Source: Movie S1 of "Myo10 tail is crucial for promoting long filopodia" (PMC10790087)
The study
The authors express different versions of human Myo10 in COS-7 cells, which have very little Myo10 of their own, and compare the filopodia (thin, actin-filled protrusions of the cell edge). The versions are full-length Myo10, a form with the tail cut off and a leucine zipper added to force pairing (HMM), and a form with four mutations in the coiled-coil region (CC mutant).

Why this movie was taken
It is the full-length Myo10 example in a set of three live recordings, one per version. Living COS-7 cells at 37 °C carry LifeAct-GFP (green, actin filaments) and mApple-tagged full-length Myo10 (red, where the expressed Myo10 is). Single panel, confocal microscope, 63× objective. The printed clock (min:s) runs from 00:00 to 09:58. Images were acquired every 2 s (300 frames); this file has 151 frames, so about 4 s apart, presumably every second image. Scale bar 10 µm.

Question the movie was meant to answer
How do individual filopodia, and the Myo10 signal associated with them, behave over ten minutes in cells expressing full-length Myo10?

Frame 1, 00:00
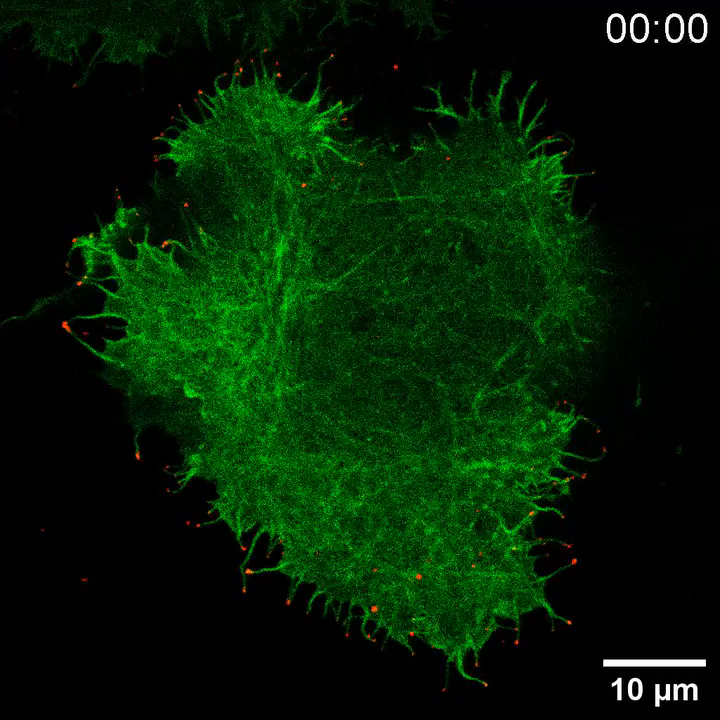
This COS-7 cell is already fringed with filopodia, so the expressed motor has established its pattern before recording begins. In a filopodium, fascin-type crosslinkers bundle parallel actin filaments with their fast-growing barbed ends at the tip. Length reflects tip polymerisation set against retrograde flow and disassembly at the base. From other work, Myo10 dimerises through an antiparallel coiled coil and walks toward barbed ends, while its tail binds phosphoinositides and integrins. The experiment asks how this full-length motor behaves as individual filopodia grow, bend and retract.

LifeAct marks shafts a few micrometres long, continuous with the cortical actin meshwork, and a few straight bundles cross the cell interior. Myo10 sits mostly as compact puncta at the distal ends, with little along the shafts, as expected if motors walk outward and collect at barbed ends. Loading is uneven: several stout protrusions on the upper right lobe carry no obvious Myo10, so a visible tip cluster is not needed for every protrusion to persist. On the left, two long filopodia converge on one bright punctum, perhaps touching or fused at their tips. Puncta over the cell body may be tips of dorsal filopodia or internal clusters; one plane cannot distinguish them.

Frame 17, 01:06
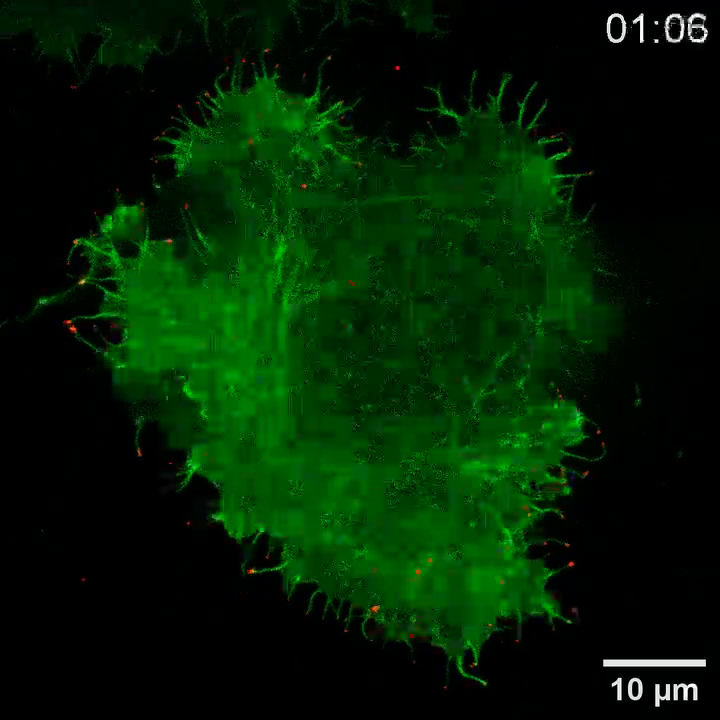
The filopodia are already moving where this minute can be read. In the first 20 seconds more than a third of the Myo10 puncta shift by 0.3 to 1 µm, and motor at the cell edge stays at the filopodial ends as they move. At the right edge, the long curved filopodium carries its Myo10 tip about 0.6 µm toward a neighbouring Myo10-tipped filopodium within four seconds, then stops short of it. A quick burst of tip polymerisation or a bend of the flexible bundle could do this. From about 00:28 the recording hardly refreshes, so the steadiness that follows does not show that assembly and retrograde flow are balanced. Myo10 dimers walk at roughly 0.3 to 0.7 µm per second in vitro (PMC5025751), so motors could replenish a tip within seconds, though these frames cannot separate exchange from retention.

At the left edge, the single Myo10 cluster shared by two long filopodia now looks like two adjacent puncta, favouring touching tips over fusion. Over the lower cell body, a second punctum appears beside a bright one within seconds, consistent with a cluster moving or a dorsal tip entering the plane; how long it lasts cannot be judged here. Smoothing of the interior LifeAct signal is compression, so it does not indicate actin loss.

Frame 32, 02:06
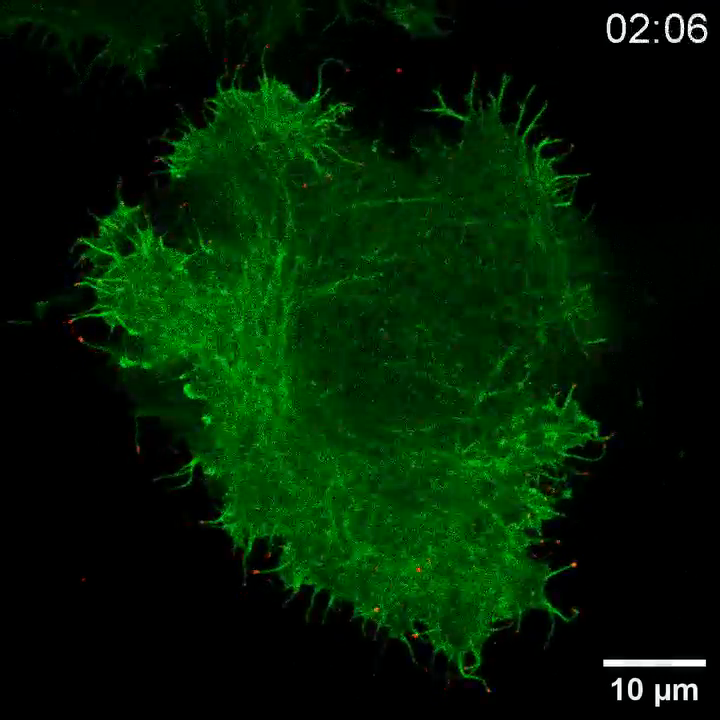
The filopodia now move more than their roots do: shafts swing and bend around bases that stay roughly in place, with Myo10 still riding at many tips. The recording refreshes properly again only from about 01:26, so the exact start of these movements is uncertain. At the left edge, the two adjacent Myo10 clusters separate to about 2 µm, each staying with its own filopodium, which further supports touching tips rather than fusion. On the upper left lobe, a nearly straight filopodium curves over into a hook, carrying its Myo10 tip about 2 µm sideways, and another Myo10-tipped filopodium curls at the lower right. Such bending probably reflects flexible bundles pushed by tip growth, pulled through their cortical roots or caught on a local attachment.

The long thin process reaching out from the left edge becomes broken and faint, through retraction, breakage or loss of focus, while Myo10 remains near its cell-side end. Over the cell body, a Myo10 spot shifts by roughly 1 µm to lie at the end of a slender actin bundle, then fades, fitting a mobile cluster or a dorsal filopodium leaving the plane. The second lower punctum also nearly disappears. Sharper interior actin is compression recovering, not new assembly.

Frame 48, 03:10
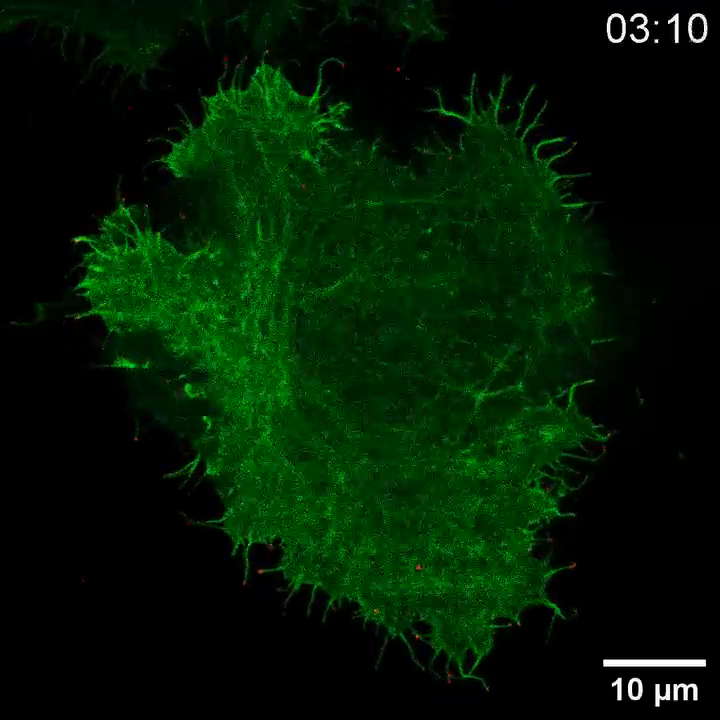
Filopodia are now turning over individually: neighbours shorten, bend or extend without a cell-wide change in the edge. At the left edge, the Myo10-tipped pair that had separated is no longer recognisable. The lower shaft and its punctum have gone, through retraction or loss of focus. Further down that side, a filopodium's tip moves about 1 µm cellward with Myo10 still on it, so the cluster survives some shortening. This probably means retrograde flow and base disassembly outpaced tip assembly there. Near the lower tip of the cell, a slender protrusion stands out with Myo10 near its end. A thin Myo10-tipped filopodium reached out from this spot at 00:00, ending about 1 µm farther from the cell, so this may be the same one shortened and thickened, or a neighbour in its place. The hooked filopodium on the upper left lobe persists.

Over the right-hand cell body, an arched actin strand and a straight bundle stand out as a Y. Both were there at 00:00, so this pattern has lasted for minutes, and its return is not new assembly. It carries no obvious Myo10. It may be a pair of converging bundles or a dorsal fold; a Y shape alone does not show Arp2/3 branching.

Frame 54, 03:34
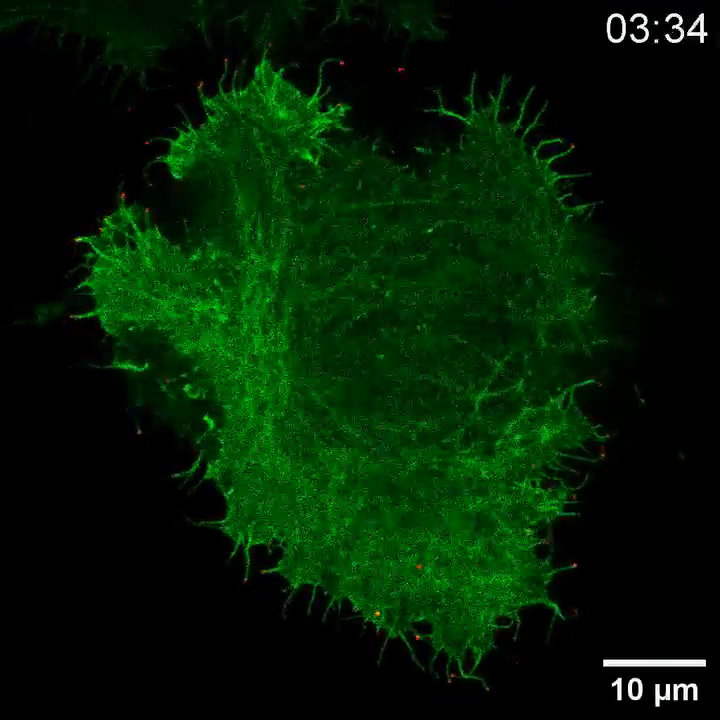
Turnover stays local: over these 24 seconds a few filopodia shorten or bend while most neighbours keep their length and the cell edge holds. On the lower left side, two neighbouring filopodia draw their tips back by about 1 µm. One of them had a faint Myo10 signal at its end that is no longer seen. Retrograde flow and base disassembly probably outpaced tip assembly, and the motor may have dispersed or left the plane. An isolated Myo10 punctum just above them also shifts slightly cellward, perhaps on a shaft too thin or out of focus to resolve.

At the right edge, by contrast, a bent filopodium reaches slightly farther out and now shows Myo10 at its end, consistent with outward delivery or with the tip entering focus. The hooked filopodium keeps its Myo10-bearing tip.

The Y-shaped actin structure persists but its arm toward the cell centre fades, favouring a shifting dorsal fold or bundle over a fixed stress fibre. The nearby ventral-or-dorsal Myo10 punctum stays put.

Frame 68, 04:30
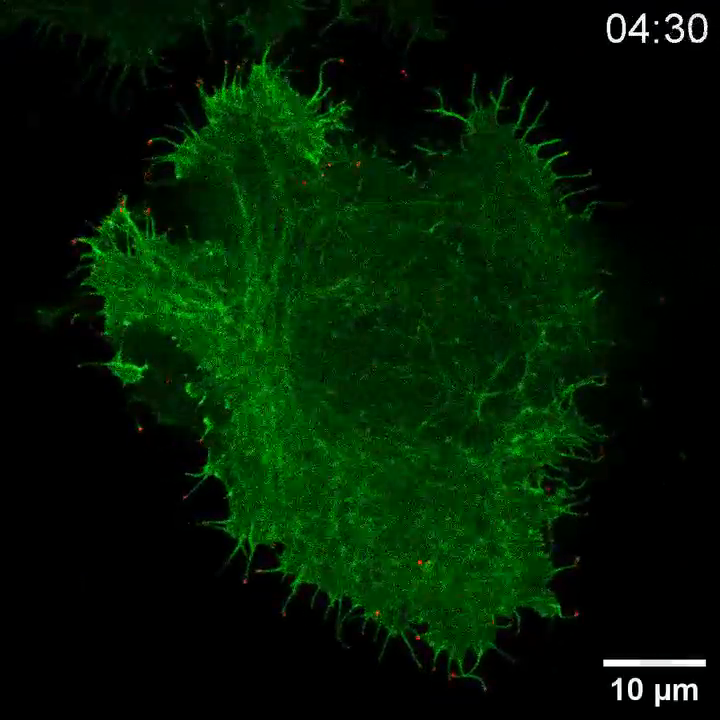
Actin now remodels into more than filopodia: at the left edge below the left lobe, a thin protrusion regains a small actin-rich sheet near its cell-side end, where a patch had already spread and narrowed earlier. It widens progressively from about 04:00 while its thin shaft still points outward. Arp2/3-driven veil growth beside the bundle could do this, though a ruffle descending into the plane could look the same. Myo10 does not visibly accumulate there. On the left lobe, bundles converging toward a Myo10-bearing tip stand out as gaps open between them, probably because the intervening sheet thins or withdraws while the crosslinked bundles persist.

At the lower right, a filopodium now meets a bright Myo10 punctum that earlier looked detached, supporting the idea that some isolated puncta mark poorly resolved tips. The hooked filopodium keeps its Myo10.

Over the cell body, a Myo10 spot beside a slender actin strand is mobile: it shifts about 1.2 µm toward the dense actin of the left side between 03:38 and 03:50, roughly 0.1 µm per second, then fades by about 04:00. A cluster travelling on cortical actin or a dorsal tip swinging through focus would fit. The Y-shaped structure persists and gains a neighbouring strand, so its earlier fading was not disassembly of the whole.

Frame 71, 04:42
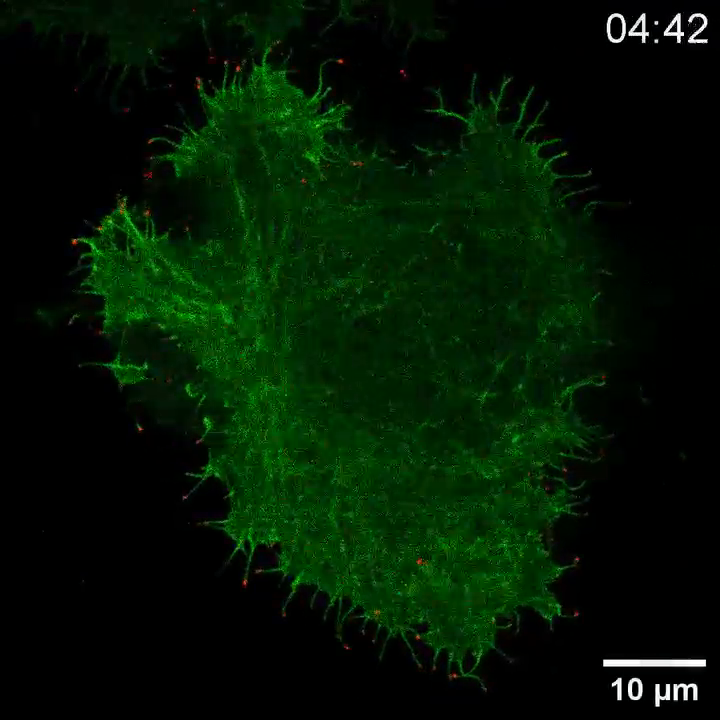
Over these 12 seconds the cell mostly holds its arrangement: filopodial roots, shaft lengths and Myo10-bearing tips stay nearly in place, including the hooked filopodium on the upper left lobe. The small actin sheet on the left-edge protrusion also persists without clear further spread, so it lasts longer than a brief flicker.

Myo10 stands out at more tips, including on the lower edge and on the neighbouring cell, while interior LifeAct and the Y-shaped structure dim. Changes this widespread, especially shared between cells, probably reflect image compression or a slight focus change rather than coordinated motor delivery or actin disassembly.

At the lower right, the shaft leading to the bright Myo10 punctum becomes hard to follow, although the punctum barely moves. That fits a thin shaft slipping below detection, and warns that an isolated punctum need not have left its filopodium.

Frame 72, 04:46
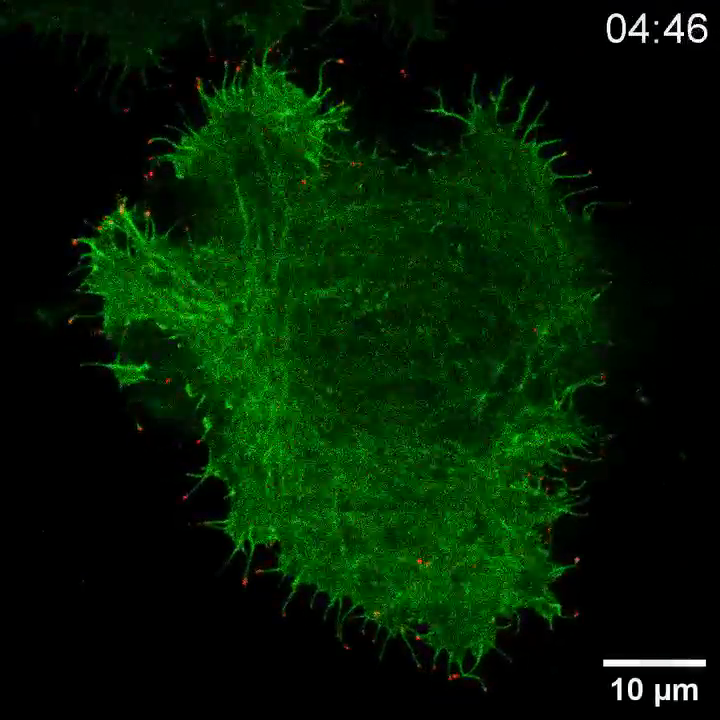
Over these four seconds the filopodia hold their arrangement: roots, shaft lengths and most Myo10-bearing tips stay in place, including the hook on the upper left lobe, and the small actin sheet at the left edge persists. This is expected for actin turnover, because flow near 1 µm per minute, typical of other cells, would move a bundle less than 0.1 µm. Myo10 could walk a micrometre or more in that time, so the steady tip clusters suggest that arrivals and losses roughly balance or that motors are retained; these frames cannot tell which.

Interior LifeAct brightens across the cell and the actin strands near the Y-shaped structure become clearer again, supporting the view that the preceding dimming was an imaging effect, not disassembly. Myo10 at a few left-edge tips, and the faint companion beside the bright lower-body punctum, also show more clearly, but a change this brief and widespread is not evidence of new recruitment.

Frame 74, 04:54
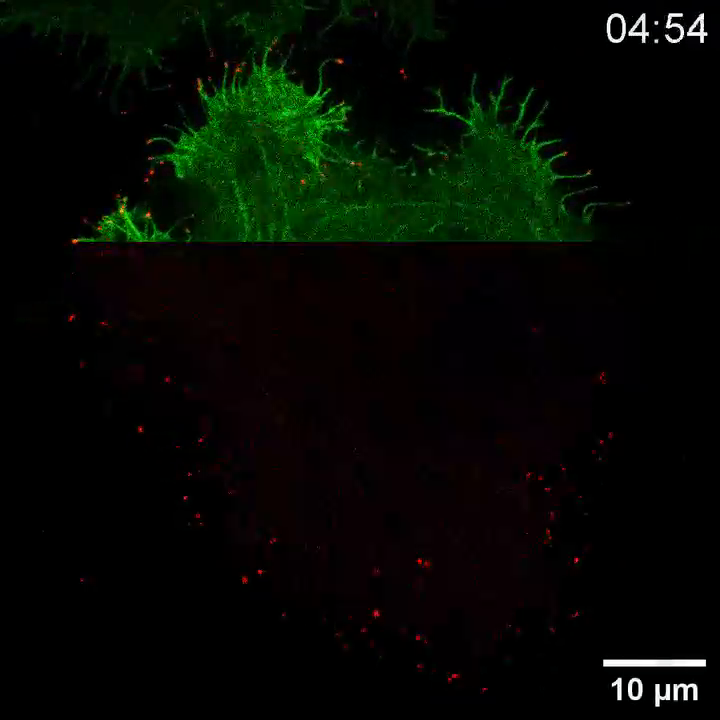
The cell has probably not changed over these eight seconds. The LifeAct signal is lost below a straight line cutting through the whole cell, which is an interrupted scan or channel dropout, not actin disassembly. Above it, filopodia keep their shape, and the hooked one still carries Myo10 at its end.

Without the actin signal, Myo10 shows its distribution more clearly: most detectable clusters outline the cell margin, matching filopodial ends seen seconds earlier, while the body holds only a very faint haze and a few puncta. This fits barbed-end-directed motors concentrating at tips, with any soluble or inactive pool too dilute to judge here. The sheet-bearing protrusion at the left edge shows a weak Myo10 spot where its thin shaft ended, and so does a filopodium at the lower tip of the cell. Bright LifeAct can therefore hide weakly loaded tips, so earlier "no obvious Myo10" readings are not proof of absence. The paired lower-body puncta persist, position unchanged.

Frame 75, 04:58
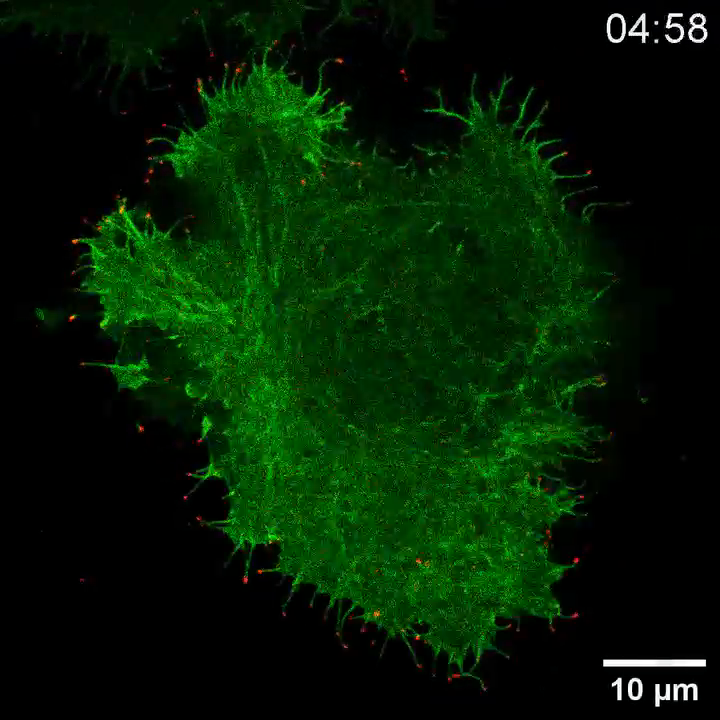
The actin cytoskeleton has come through intact: LifeAct returns across the whole cell within four seconds, with cortex, filopodia and interior bundles where they were before the dropout. Real disassembly and regrowth of that much actin could not restore the same pattern so quickly, so the loss was in the recording.

With shafts and motor visible together again, many of the Myo10 clusters exposed at 04:54 can be assigned to filopodia. Along the lower left and lower edges they cap individual shafts, and the sheet-bearing protrusion has its weak Myo10 spot at the end of its thin shaft, away from the sheet. This supports concentration at the distal, probably barbed-end, region. A few clusters off the left edge still lack a resolvable shaft, so they may sit on very thin or out-of-focus filopodia, or on material left behind.

The paired lower-body puncta stay put, while a fainter one nearby almost disappears beneath LifeAct, which reflects masking rather than Myo10 loss.

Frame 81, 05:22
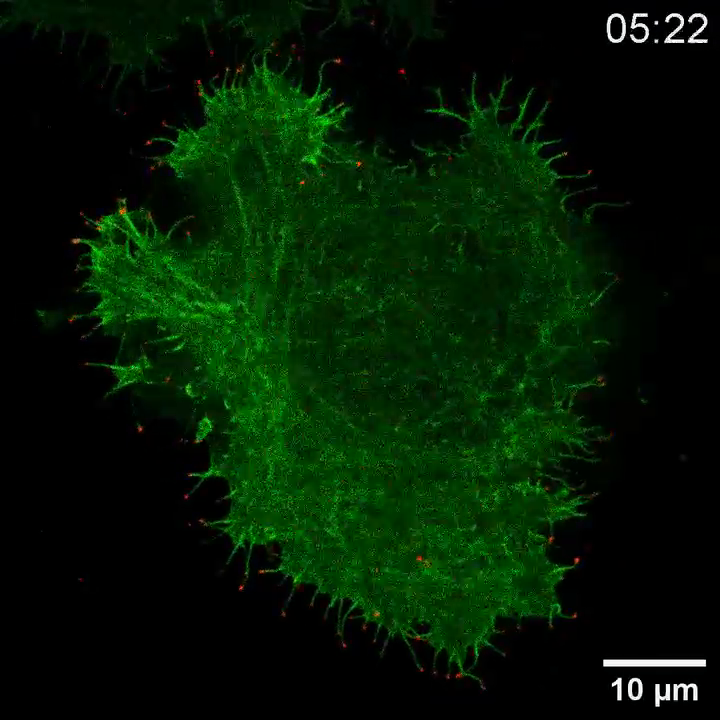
Individual filopodia keep remodelling while the cell edge holds. The clearest case is on the lower left edge, where a filopodium keeps its length until about 05:10, then swings and lengthens, carrying its Myo10 tip about 1 µm outward within some ten seconds. Its root stays put and the Myo10 moves with the end, as expected if the motor stays with barbed ends while tip polymerisation outpaces retrograde flow. Straightening or tilting of the shaft into the plane could contribute, and the tip signal does not brighten, so extension needs no visible extra Myo10.

At the left edge, the small actin sheet becomes more angular and puts out a second, short pointed projection without clear Myo10. Its filaments may be gathering into a bundle, or the veil may be withdrawing around one. The original shaft keeps its weak Myo10 tip.

The paired lower-body puncta persist. The Y-shaped structure is barely distinguishable by 05:22, but interior LifeAct dims generally, so disassembly cannot be inferred.

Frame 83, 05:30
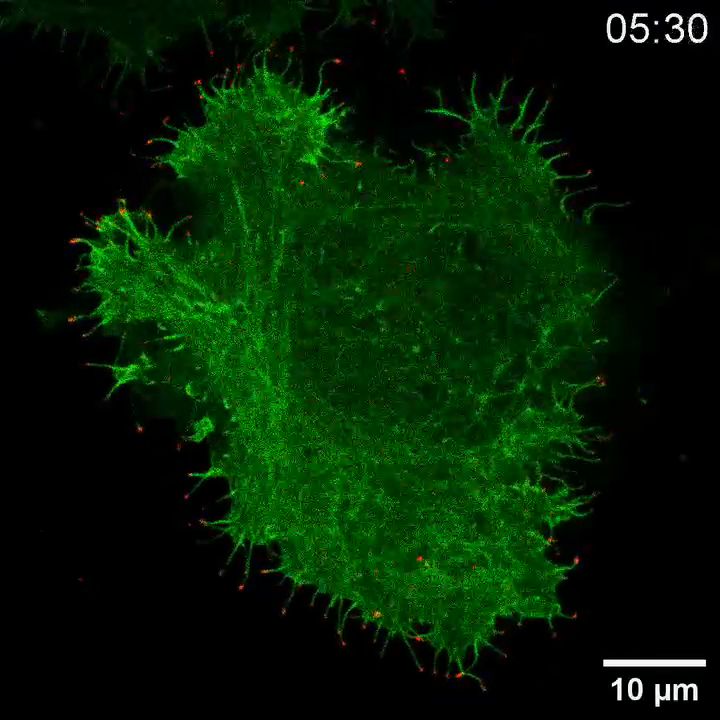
The filopodia hold steady over these eight seconds: most roots, shafts and Myo10-bearing tips stay in place, including the hook on the upper left lobe and the recently extended filopodium on the lower left edge. That filopodium neither snaps back nor keeps lengthening, so its extension looks like a short burst followed by a pause, perhaps as tip assembly and retrograde flow came back into balance.

The clearest local change is a small actin-rich patch beside the lower left edge, which broadens away from the cell body by 05:30. Myo10 does not fill it. A punctum that sat at the patch's outer end at 05:22 is no longer seen there at 05:26, and one now stands out about 1.5 µm farther from the cell, at a spot that was only faint before, with thin actin pointing toward it. This fits a short filopodium growing from the spreading sheet with motor at its end, although a ruffle and a dim tip tilting into the plane could look the same.

Strands near the Y-shaped structure are distinct again, supporting the view that their dimming at 05:22 was not disassembly. The paired lower-body Myo10 puncta persist. A faint extra spot to their right appears only at 05:30, too briefly to count as a new cluster.

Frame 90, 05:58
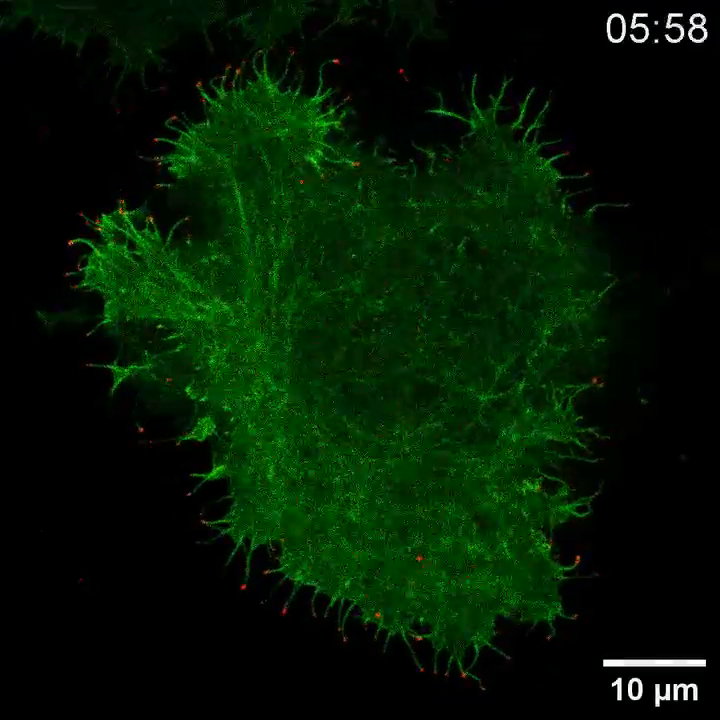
The filopodia continue to remodel one at a time, and the sharpest change is beside the lower left edge. There, the small actin patch that broadened at 05:30 has narrowed, and a very thin process carrying Myo10 now reaches about 3 µm beyond it. LifeAct is barely detectable along this process, so it probably holds few filaments. It may have grown out from the patch, with Myo10 moving along or with its tip, or an existing shaft may have swung into focus. The nearby isolated punctum barely moves.

The older left-edge sheet also narrows around its persistent shaft, favouring veil withdrawal or filament bundling over continued Arp2/3-driven spreading. Lower on the left lobe, a Myo10-tipped filopodium disappears, through retraction or loss of focus, while the hook on the upper left lobe persists.

The fainter of the paired lower-body puncta is nearly lost only in the final seconds, as the whole image dims, so Myo10 dispersal cannot be inferred.

